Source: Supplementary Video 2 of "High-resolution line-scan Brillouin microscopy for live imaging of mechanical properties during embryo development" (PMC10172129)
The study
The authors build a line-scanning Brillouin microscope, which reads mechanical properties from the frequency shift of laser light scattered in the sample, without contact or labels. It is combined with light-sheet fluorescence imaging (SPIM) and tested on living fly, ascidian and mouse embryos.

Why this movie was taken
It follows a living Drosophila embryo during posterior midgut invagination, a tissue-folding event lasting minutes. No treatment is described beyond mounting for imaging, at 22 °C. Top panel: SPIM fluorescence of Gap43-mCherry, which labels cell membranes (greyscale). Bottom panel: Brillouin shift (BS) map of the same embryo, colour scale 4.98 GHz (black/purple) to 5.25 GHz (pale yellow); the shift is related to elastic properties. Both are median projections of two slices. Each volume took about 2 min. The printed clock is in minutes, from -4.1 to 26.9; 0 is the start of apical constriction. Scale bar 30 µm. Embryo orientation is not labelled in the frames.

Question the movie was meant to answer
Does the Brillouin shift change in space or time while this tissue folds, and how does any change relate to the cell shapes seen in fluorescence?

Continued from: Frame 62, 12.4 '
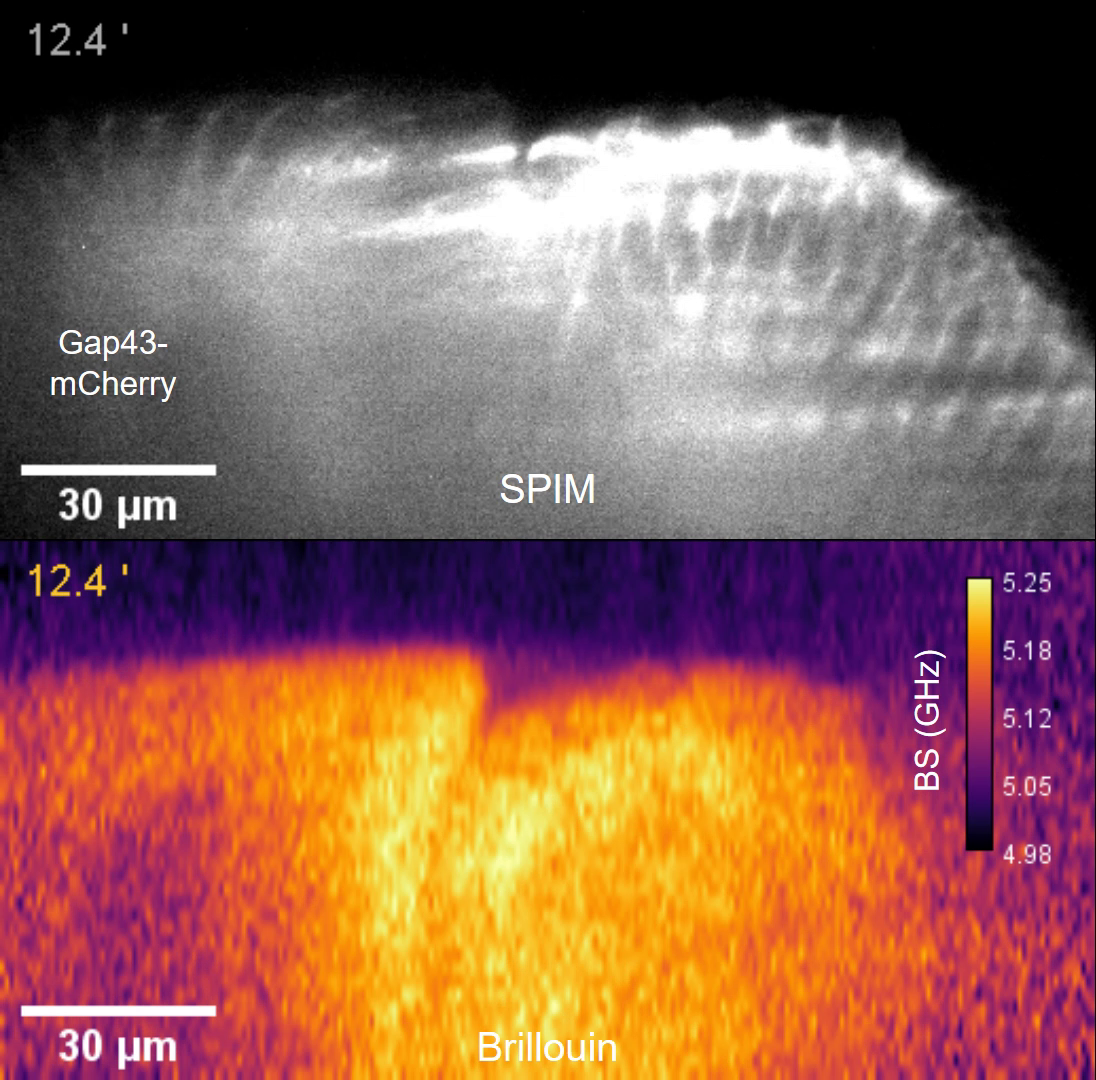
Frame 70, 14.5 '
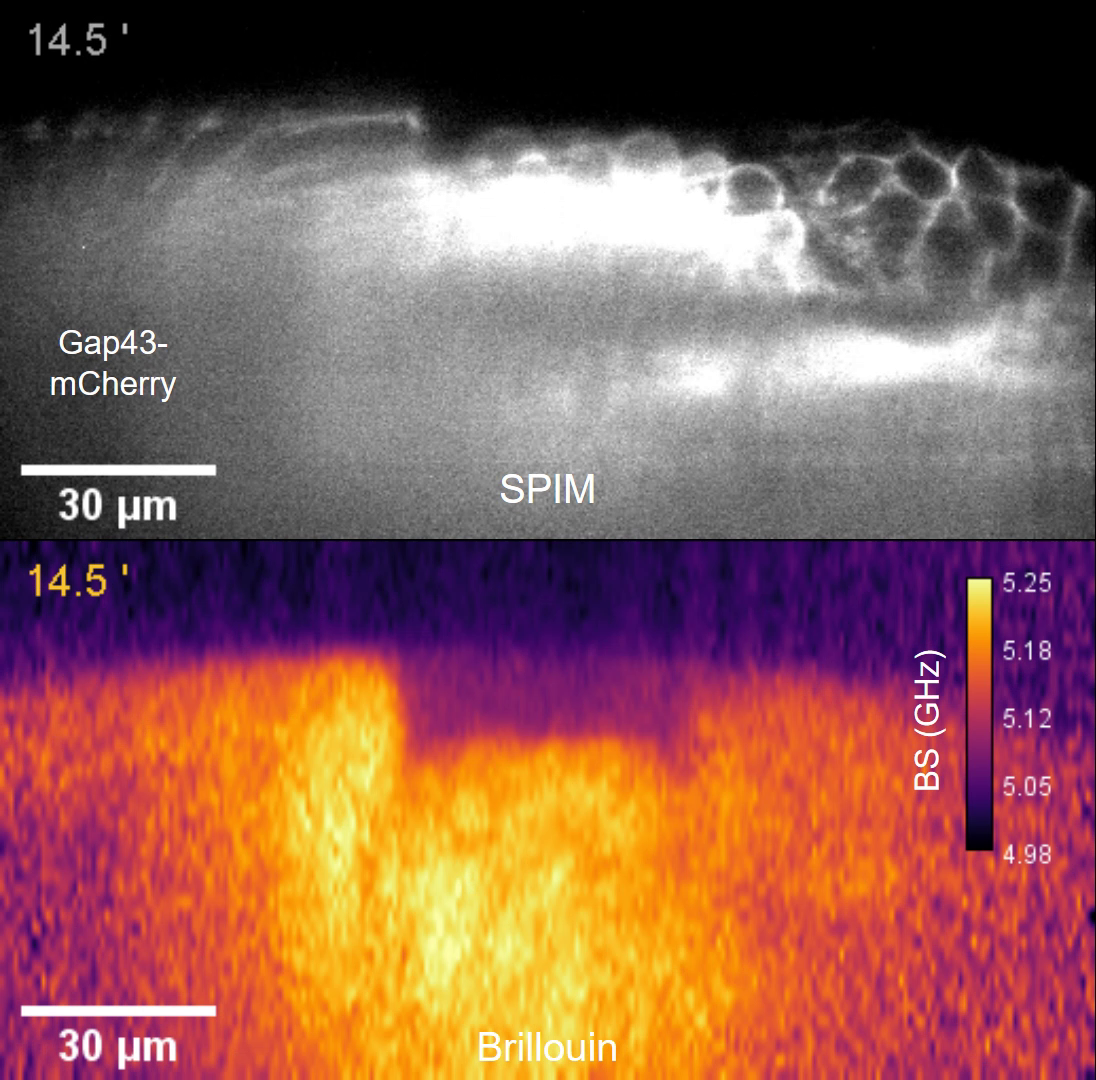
The primordium is sinking into a broad trough while still advancing away from the pole. Between these volumes, the shoulder moves about 11–15 µm and the narrow gap becomes a flat-floored trough, about 45 µm wide and 12–14 µm deep in the Brillouin map. The Gap43-mCherry floor lies only 5–6 µm down, so the two panels probably caught slightly different moments or planes. Probably apical contraction and posterior tissue flow both contribute.

A row of rounded cells, about 8–9 µm across, sits directly on the intense Gap43-mCherry plate, as expected of pole cells riding on constricted midgut apices. Behind the plate, several layers of polygonal cells replace the columnar view. These are probably following epithelium cut obliquely, perhaps with mesoderm beneath, and lateral tissue entering the plane could make the change look more sudden.

The highest Brillouin shift, roughly 5.24 GHz, now fills the sheared shoulder almost to its surface and lies deep below the trough, while the backward arch has faded. Below the trough it is about 45 MHz above the value at that place before folding, but in the shoulder only about 10 MHz above. The polygonal cells read near 5.15 GHz, but tissue near the curved end read only slightly higher (5.16–5.17 GHz) before folding, so this says little about packing. The trough itself reads about 5.07 GHz, above the fluid outside at 5.01, probably because it holds perivitelline fluid.

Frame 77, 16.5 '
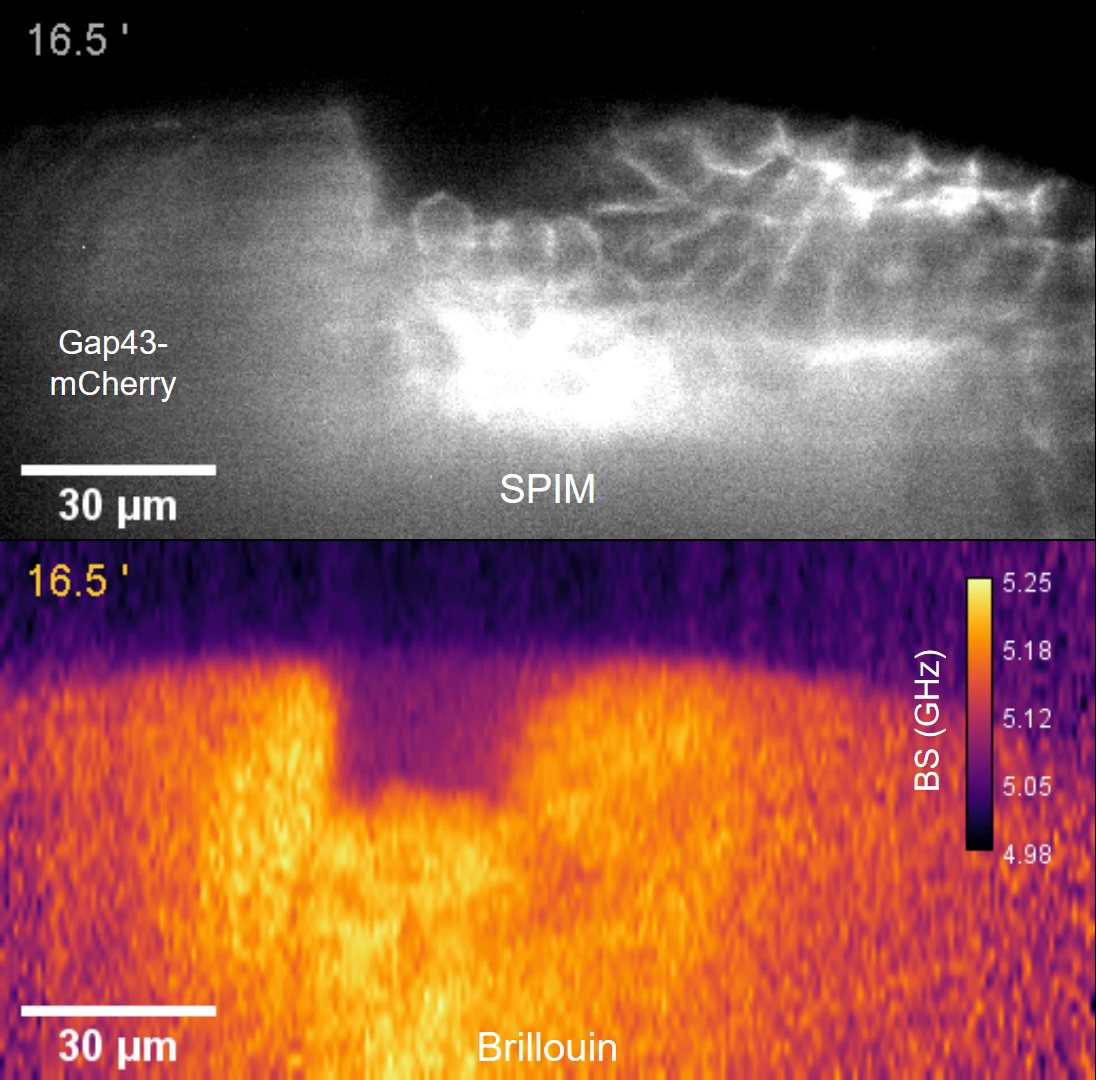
The posterior tissue now sweeps forward around the sinking primordium, and the trough becomes a deep pocket. Its posterior lip advances about 28 µm in two minutes while the shoulder moves only about 10 µm, so the pocket narrows from about 45 to 26 µm and deepens to roughly 20 µm in the Brillouin map. The dense Gap43-mCherry mass drops about 20 µm below a row of rounded cells, and becomes more compact, as expected if the constricted midgut tissue folds inward. In other embryos, too, this invagination becomes cup-shaped and seems to drop from the surface (PMC4636290).

The pocket's posterior wall consists of long cells whose membranes fan around the lip, so tissue behind the primordium is bending into the fold. From other work, midgut invagination pulls on the germband (PMC4636290) and germband extension lets the endoderm internalize fully (PMC7054018), so pulling and pushing may both act here. The rounded cells on the pocket floor resemble those that sat on the plate, so they are probably pole cells carried down with it.

The Brillouin shift eases slightly in the shoulder, to about 5.21 GHz, and the deep maximum moves lower. The posterior wall reads about 5.19 GHz. That is higher than this tissue read nearer the curved end, but no higher than unfolded epithelium read at the same place, so it does not show that bending raised the shift.

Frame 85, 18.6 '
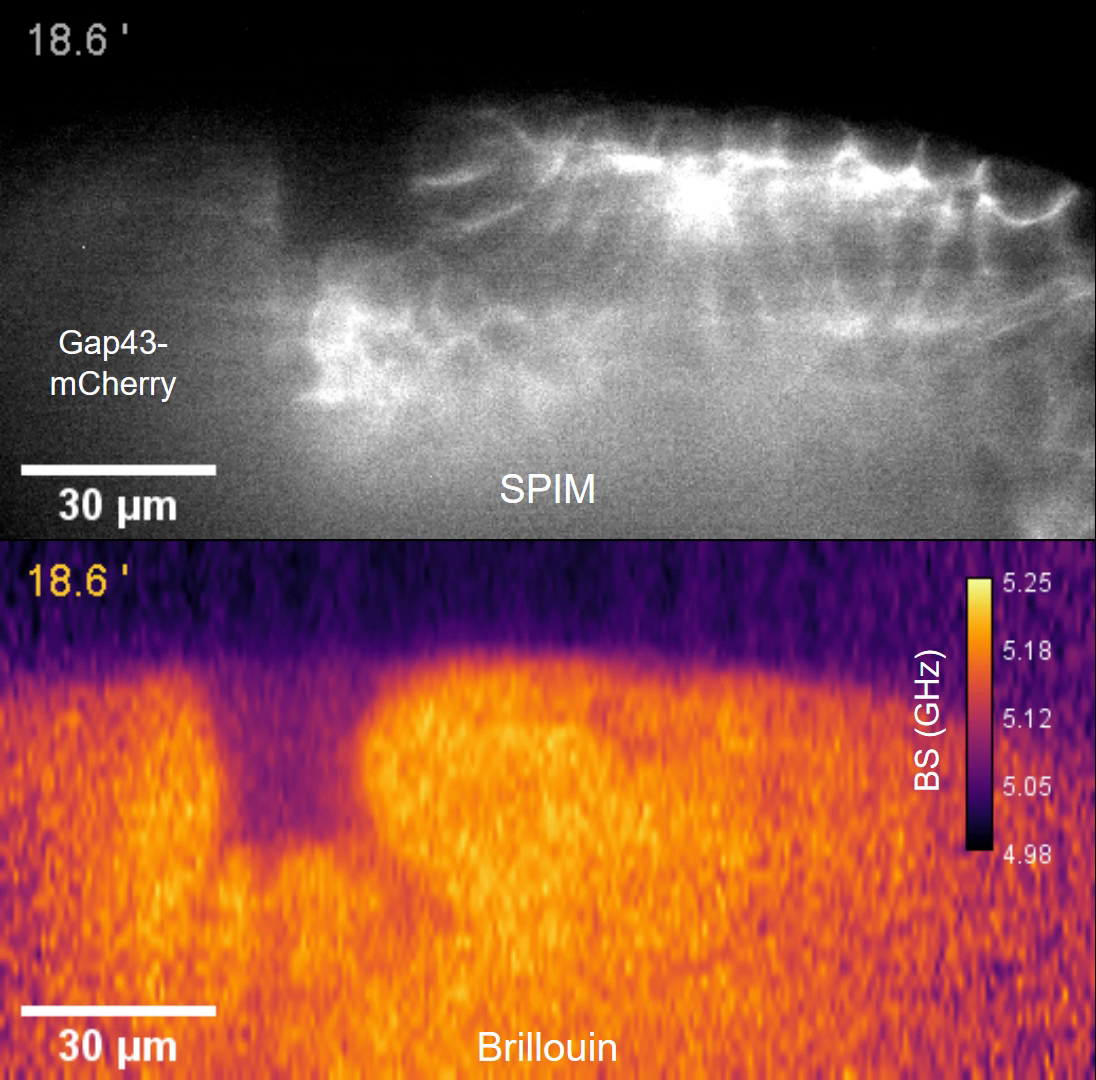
The posterior tissue is now rolling over the invaginating midgut, so the pocket narrows and deepens while the whole fold moves away from the pole. In the Brillouin map its posterior lip advances about 23 µm and the shoulder about 20 µm. The opening shrinks to roughly 22 µm and depth reaches about 27 µm. Germband extension and pull from the midgut could both move the lip forward: elongated cells still fan around it, and upright cells follow behind.

The rounded floor cells are no longer distinct. Ring-like Gap43-mCherry profiles below the lip could be pole cells being enclosed, but could also be cut epithelium. The dense membrane mass moves forward and dims, through spreading, scattering or leaving the plane.

The Brillouin shift falls to about 5.18 GHz in the shoulder and 5.17 GHz below the floor, while the bulging lip stays near 5.19–5.20 GHz. Shoulder and floor now read what those places read before folding, so the extra shift has disappeared at both positions, although cells are not tracked. A slightly lower-shift seam under the lip may be a narrow lumen.

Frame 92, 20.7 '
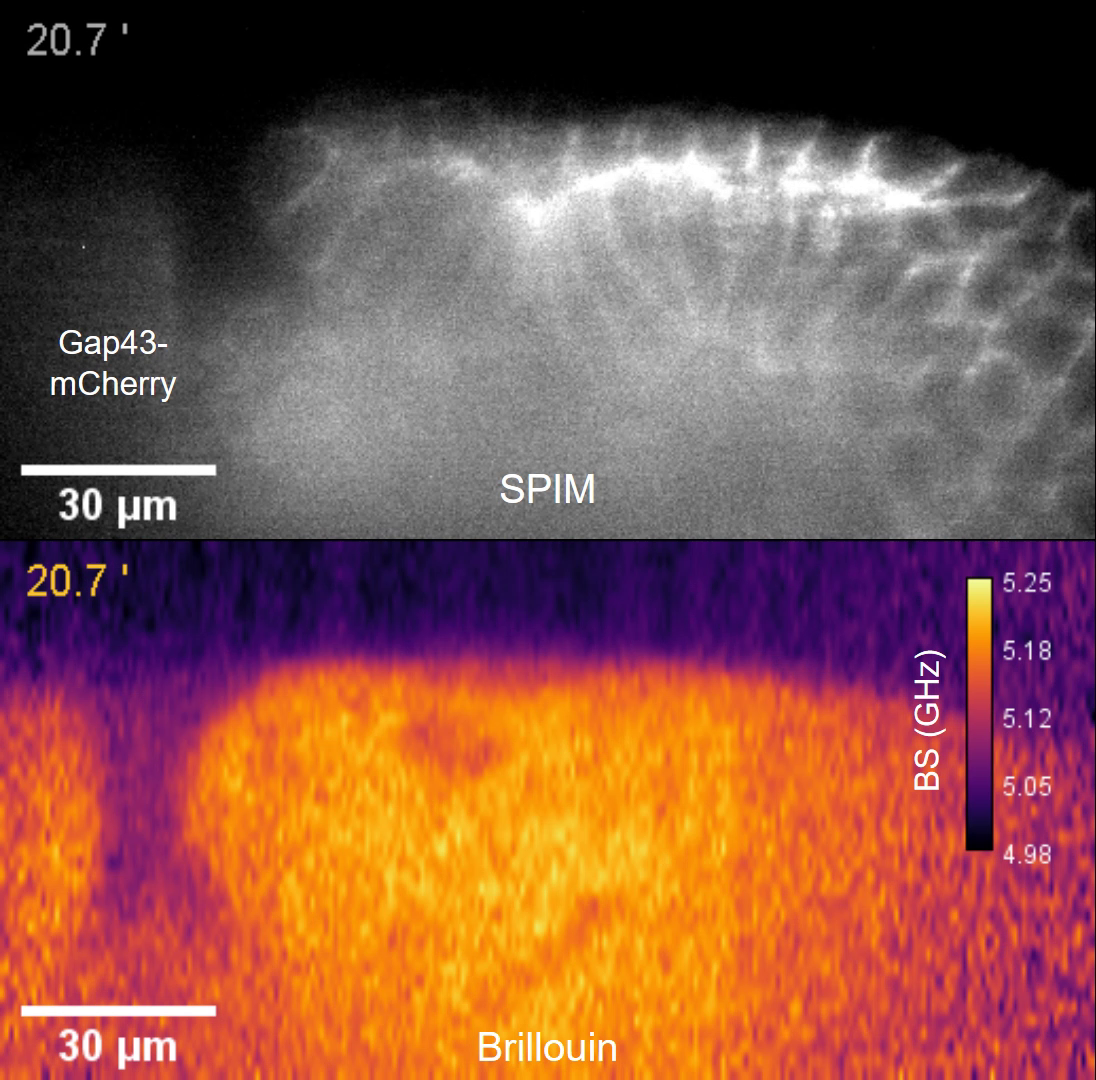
The posterior tissue is folding farther over the midgut pocket at about the same speed, so the pocket narrows to a deep cleft. In the Brillouin map, the posterior lip moves about 23 µm and the shoulder about 20 µm. The opening shrinks from roughly 22 to 14 µm, and the now indistinct floor lies nearly 40 µm down. Membranes at the lip curve around its rounded edge, while cells behind it travel along too, still consistent with germband extension coupled to the moving midgut. The midgut's dense Gap43-mCherry mass has faded to a deep blur, probably through scattering, so I cannot tell whether pole cells are enclosed.

The shoulder now reads about 5.15 GHz, but it has moved to the far end of the imaged sheet, where epithelium read the same before folding. This is therefore not evidence of further softening. Tissue inside the lip stays near 5.19–5.20 GHz over a broader region. A lower-shift pocket beneath the surface moves forward with the lip, about 40 MHz below the tissue on either side. Allowing for panel offset, it roughly coincides with a bright membrane indentation whose neighbouring cells fan inward. It may be a small fluid-filled crevice or softer, more hydrated cells. Polygonal profiles nearer the pole could be mesoderm or obliquely cut epithelium.

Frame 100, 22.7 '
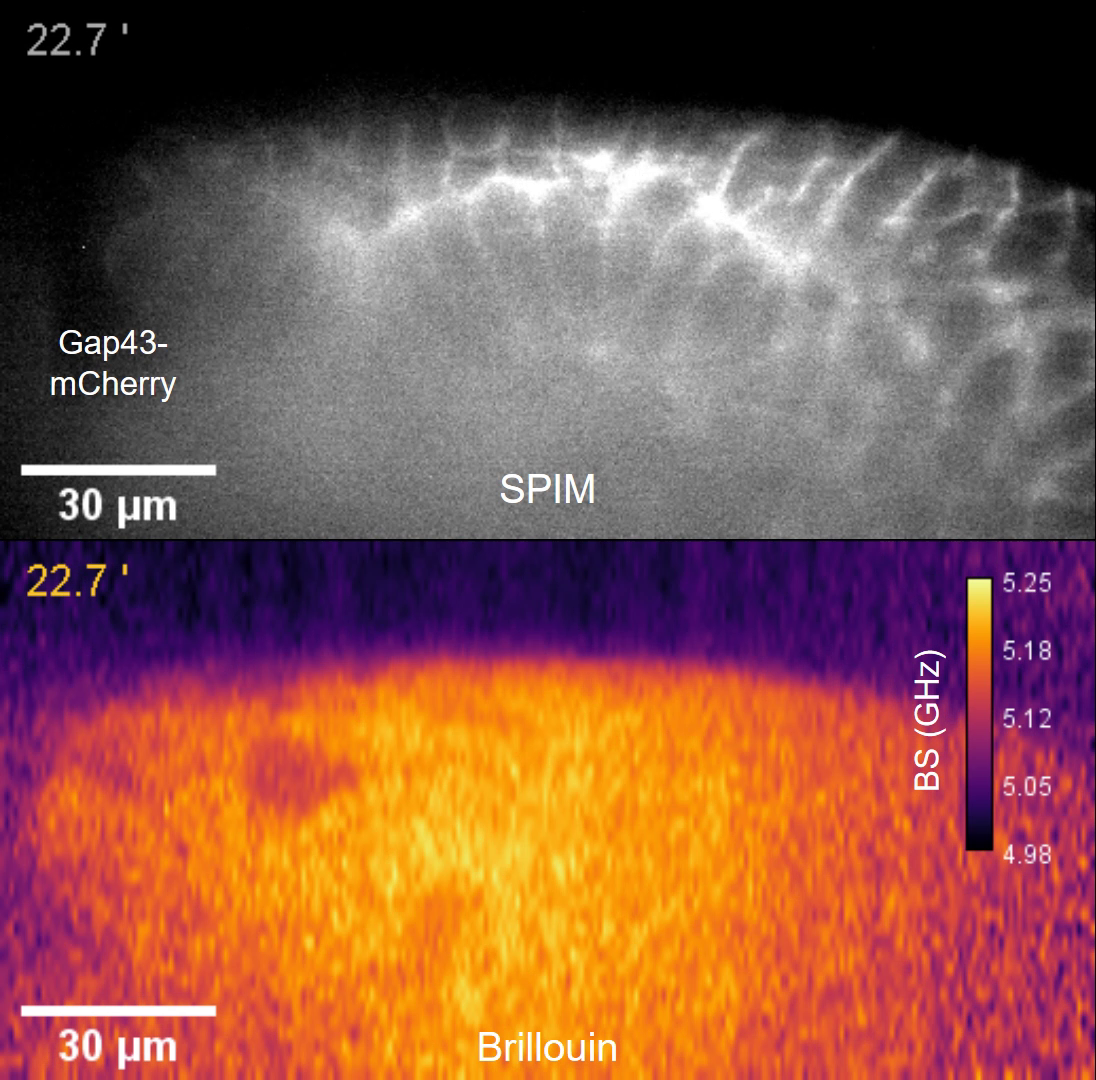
The germband keeps advancing over the midgut invagination, carrying the fold to the edge of view. The posterior lip moves about 20 µm in roughly 2 minutes and the tissue behind it about 25 µm, close to the previous speed. The shoulder has left the field, so I cannot tell whether the cleft deepens or closes.

Behind the lip, Gap43-mCherry resolves short outer cells above a bright arched boundary, with inner cells fanning beneath it. These layers could be ectoderm over mesoderm, which travel together during germband extension, although oblique cutting remains possible.

The low-shift pocket stays about 35–40 µm behind the lip and still coincides with the membrane indentation once panel offset is allowed for, so it belongs to the moving tissue. It reads about 5.14 GHz, but the tissue beside it has fallen equally, leaving the contrast near 40 MHz. This steady contrast favours a real fluid-rich crevice or hydrated cells that is carried along, not one that is softening. Tissue at the lip also falls, to about 5.15 GHz, as unfolded epithelium does toward this end. The deeper maximum, near 5.22 GHz, shifts less than the lip, suggesting that the elevation is not fixed to one set of cells.

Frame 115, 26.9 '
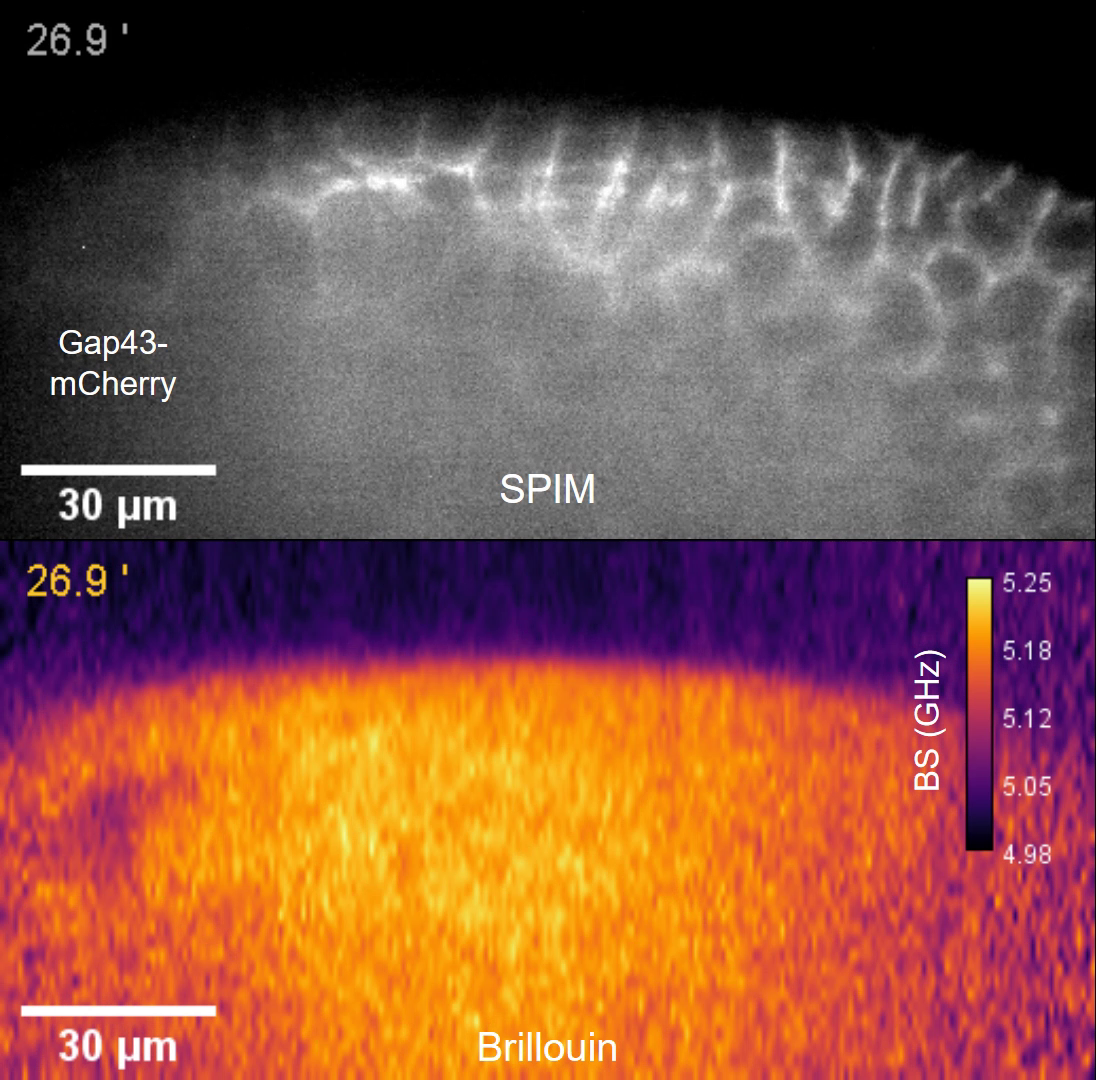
The germband is still sweeping over the invaginated midgut, away from the pole, but it is slowing. The membranes and the low-shift pocket move about 17 µm and then 12 µm per 2-minute volume, against roughly 20–25 µm before. In other studies, the fast phase of germband extension lasts about 30 minutes, with the midgut end of the germband moving near 8 µm/min (PMC13060839), so this may be its end. The lip and cleft have left view, so I cannot judge closure.

Behind them, Gap43-mCherry shows outer cells standing more upright above rounded cells about 8–9 µm across. This relaxed, layered arrangement strengthens the ectoderm-over-mesoderm reading.

The pocket reads near 5.10 GHz, yet it still lies only 40–50 MHz below its neighbours, which also read lower toward the end of the field. It therefore persists as a fluid-rich space or hydrated cells without clear further change. The outer cells sit near 5.18 GHz, without the fold's sharp maximum. The broad inner elevation, 5.19–5.22 GHz, stays in place as tissue passes through it, and lies where the shift was highest before folding, so depth and optical effects probably contribute. The movie therefore links a local, transient rise to folding, without separating stiffening from compaction.

